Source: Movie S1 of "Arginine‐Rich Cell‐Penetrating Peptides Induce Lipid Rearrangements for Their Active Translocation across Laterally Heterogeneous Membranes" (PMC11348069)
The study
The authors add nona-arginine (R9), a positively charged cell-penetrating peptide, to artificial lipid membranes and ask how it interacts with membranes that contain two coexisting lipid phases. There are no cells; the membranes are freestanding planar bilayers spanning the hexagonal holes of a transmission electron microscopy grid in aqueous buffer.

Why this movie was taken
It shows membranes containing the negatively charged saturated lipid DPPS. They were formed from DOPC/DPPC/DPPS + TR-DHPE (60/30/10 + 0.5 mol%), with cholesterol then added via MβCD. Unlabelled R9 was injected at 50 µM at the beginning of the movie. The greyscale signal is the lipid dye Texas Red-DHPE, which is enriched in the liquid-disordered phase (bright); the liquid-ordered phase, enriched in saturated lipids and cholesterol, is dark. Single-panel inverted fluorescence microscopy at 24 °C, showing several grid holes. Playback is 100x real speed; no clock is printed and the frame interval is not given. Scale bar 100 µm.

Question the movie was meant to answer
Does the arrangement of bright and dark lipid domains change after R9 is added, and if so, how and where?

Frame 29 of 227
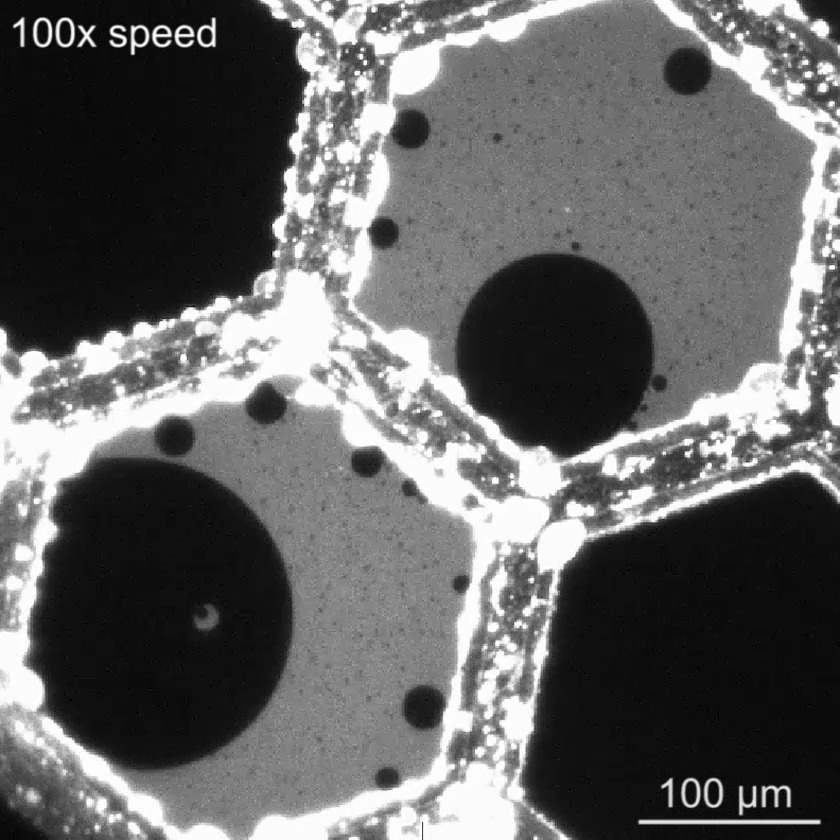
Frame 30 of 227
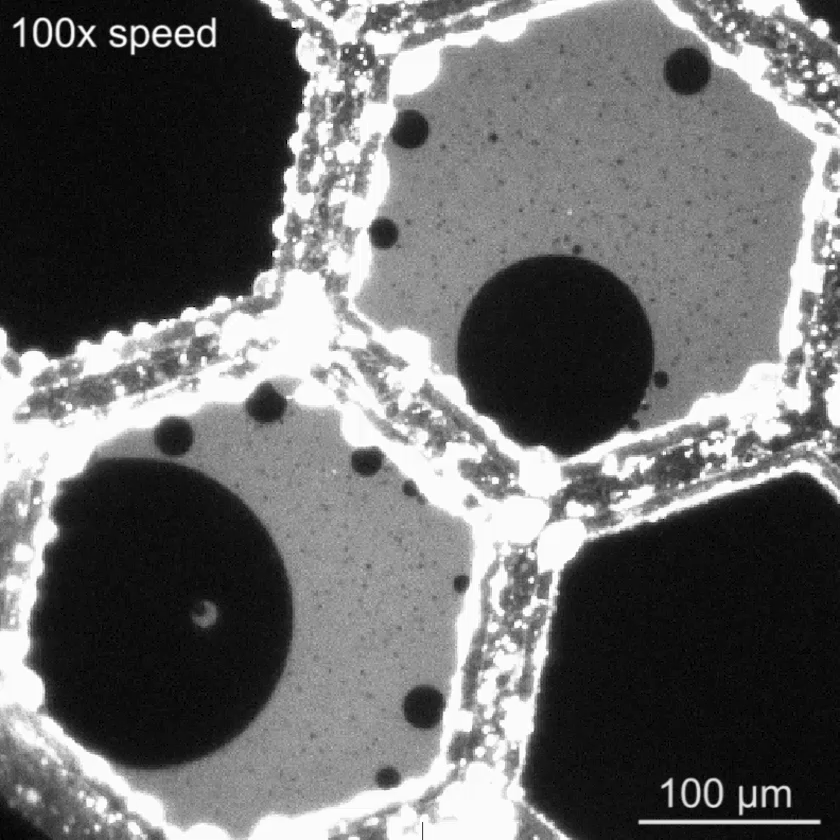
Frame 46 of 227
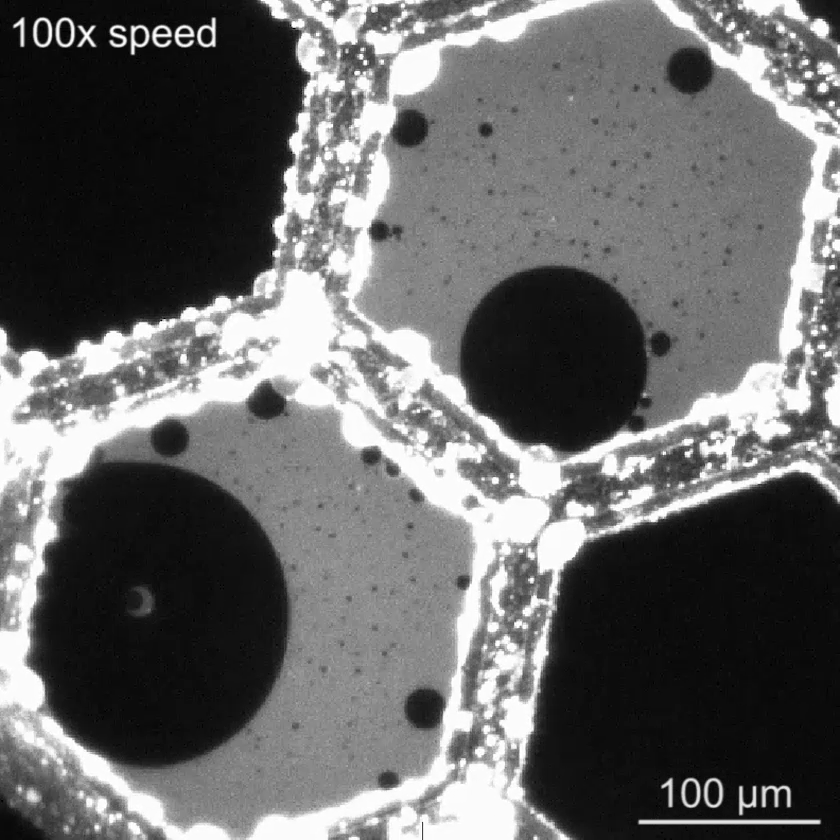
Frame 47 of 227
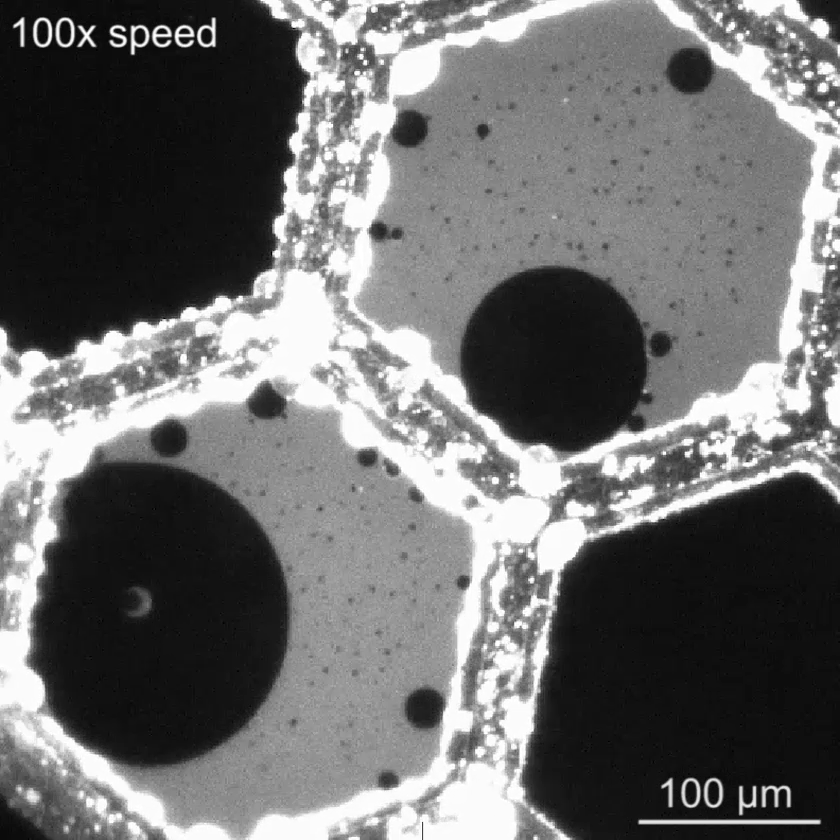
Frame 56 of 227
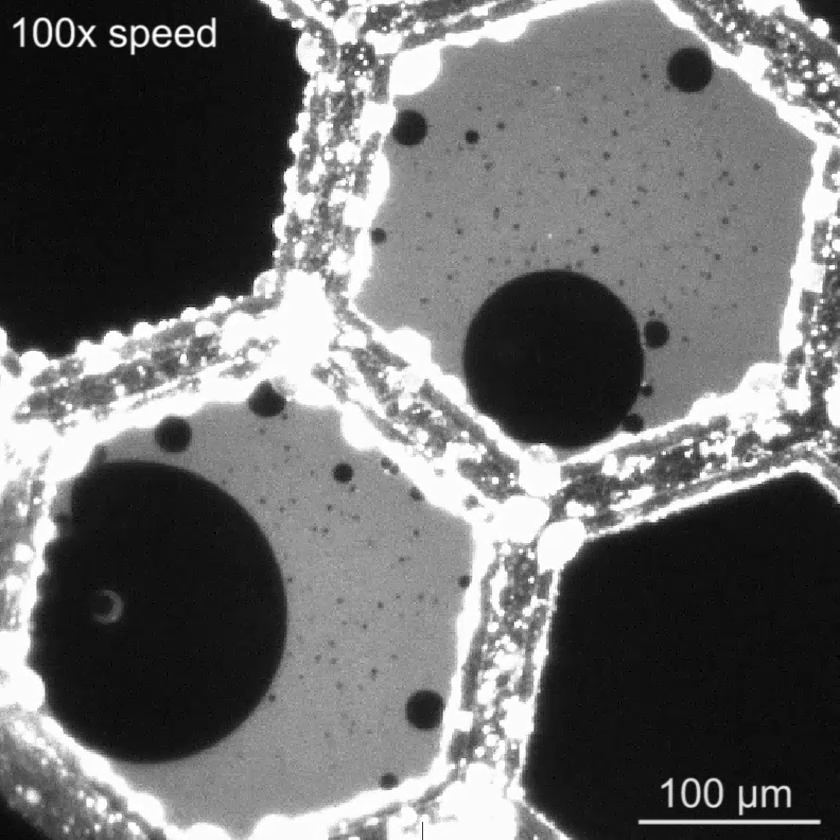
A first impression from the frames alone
Ordered phase nucleates anew while the existing ordered phase shrinks, as if the new domains were a different phase. Seen: dozens of dark spots appear across the disordered phase over about 20 frames, while the large and original rim domains shrink. Established: at fixed composition and temperature, extra ordered lipid should join existing domains, and line tension should feed large domains from small ones. Inference: dissolution of the old phase and nucleation of a new one together are hard to explain with one ordered phase near equilibrium. The new domains may have a different composition (for example peptide-bound DPPS-rich lipid) or a different leaflet arrangement. Local supersaturation around dissolving domains is an alternative.

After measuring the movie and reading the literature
New membrane domains grow without joining old ones
After a positively charged peptide is added, fresh dark patches form all over two artificial membranes, and three of them grow for minutes beside a shrinking older dark patch without visibly merging with it; why is untested.

What cannot be shown comes first. Whether the new domains are a different phase needs labelled lipid or peptide, an order probe and a peptide-free control; none exists here. The only composition test available, dye exclusion at equal size, gave no consistent difference (0.237 old, 0.244 new at 1500-1800 px; up to 0.056 either way at other sizes).

The first reader's observation is right in 2 of 2 membranes. Within about half a minute small dark ordered spots appear throughout the disordered phase, while the large ordered domains begin to shrink in the same few frames, f14-20. All five tracked rim domains shrink, though some slide toward the glaring rim. The source paper states both facts and explains the spots as R9-driven DPPS clustering, with FITC-R9 concentrated on them.

What the parts of the paper I read do not describe is how new and old behave side by side. Of four new domains tracked at old-domain edges, three grow six- to twelvefold while the old domain shrinks; the fourth shrinks and vanishes. None of the three is seen to merge. Two lie against the old domain with no bright film resolved for about 110 and 165 frames and keep their round outlines; the third keeps a visible gap until about f154. A film below optical resolution is possible, and I did not follow the small spots, some of which may fuse with old domains.

One old remnant seems to fuse with the old domain within a frame: it vanishes at f181-182 without loss of dark area or gain by satellite C. This would be a useful comparison, but it is one event, and that remnant had stopped shrinking and slightly grown, as new domains do, after a poorly resolved passage at the rim.

One-leaflet domains are unlikely, since they should be about half bright. Local supersaturation does not explain spots about 70 µm from large old domains in about 30 s, although density at f22 is higher near them. A fusion barrier from peptide at domain edges, proposed in theory for amphipathic peptides, is a serious rival for the non-merging, but not by itself for growth of new beside shrinking old.

My reading: bilayer-spanning, DPPS- or peptide-rich domains that differ from the old ordered phase (about 0.5); three-phase coexistence about 0.2. Decisive tests: labelled R9 with an order probe on a satellite touching an old domain, fluorescence recovery within a satellite, and peptide-free DPPS membranes under the same light.

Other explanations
1. Same ordered phase with a fusion barrier (peptide-coated edges, charge repulsion, dimpling), about 0.35. For: dye match; theory that amphipathic peptides at edges raise the barrier (PMC10608175, PMC8618981); a small spot stays stuck on A for about 8 frames, so new-new fusion may be slow too; resolved gap around A until f154. Against: does not explain growth of new beside shrinking old.
2. Supersaturation around dissolving old domains as the cause of the spots, about 0.07. For: at f22 density is 15-18 per 10^4 px within 40 px of old domains against 9 at 60-130 px; f24 also falls off. Against: by f26-30 roughly flat to 130 px (about 70 µm), in about 30 s, too fast for lipid diffusion at a few µm²/s (established range). Flow was not measured and could carry spots.
3. One-leaflet domains, under 0.1: with dye in both leaflets they should read about 0.5-0.6; large new domains read 0.24. Symmetric dye is assumed.
4. Ordinary ripening of one phase as the sole cause, under 0.05: smaller satellites grow while the far larger old domain shrinks. Ripening among new domains is possible (the fourth spot shrinks near B).
5. Light-induced demixing, about 0.05: no DPPS, light-only record was seen.
6. Drift, focus or compression artefact: unlikely; no drift and domains persist for over 100 frames. Frame-to-frame noise from compression does affect the spot counts.

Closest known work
PMC11348069 (source; opened, read in part), the nearest: same nucleation, dissolution and DPPS-clustering explanation. Left as new: three satellites that grow to the end of the movie and do not visibly merge with old ordered domains.
PMC10608175 (opened, passages): theory; amphipathic peptides at Lo edges raise the fusion barrier. Same: peptide may block merging. Differs: nanodomains, amphipathic helices, no experiment, no old/new distinction.
PMC8618981 (opened, passages): earlier theory with fully occupied boundaries.
Not opened, listing only: PMC10223986 (review, isothermal triggers of phase separation), PMC9697951 (charged lipids alter domains), PMC6343925 (R9, cholesterol re-organisation and de-packing).
Six searches found no report of peptide-made ordered domains failing to merge with pre-existing ones; titles and abstracts only.

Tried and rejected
Dye intensity as a phase marker: differences up to 0.056 with changing sign (A and B darker than old at small size, slightly lighter when large; C equal or lighter), confounded by halo from the rim. The large old domain reads 0.15 and satellites 0.24, but old rim domains of satellite size read 0.237: a size/halo effect.
Grey disc in the lower old domain (0.30 against 0.15, f215-227): a real third brightness level, unexplained; it does not match the satellites and may be an overlying membrane.
Dark spot growing in one bright hole inside the old domain (f18-66): becomes a crescent; cannot tell wall contact from fusion, so not counted.
First satellite tracker failed, replaced by watershed, which mis-split the lower big domain at f20-40; a check values used there.
Old-old fusion as a control: demoted, doubtful lineage, n=1.
No resolution test for a thin bright film was run.

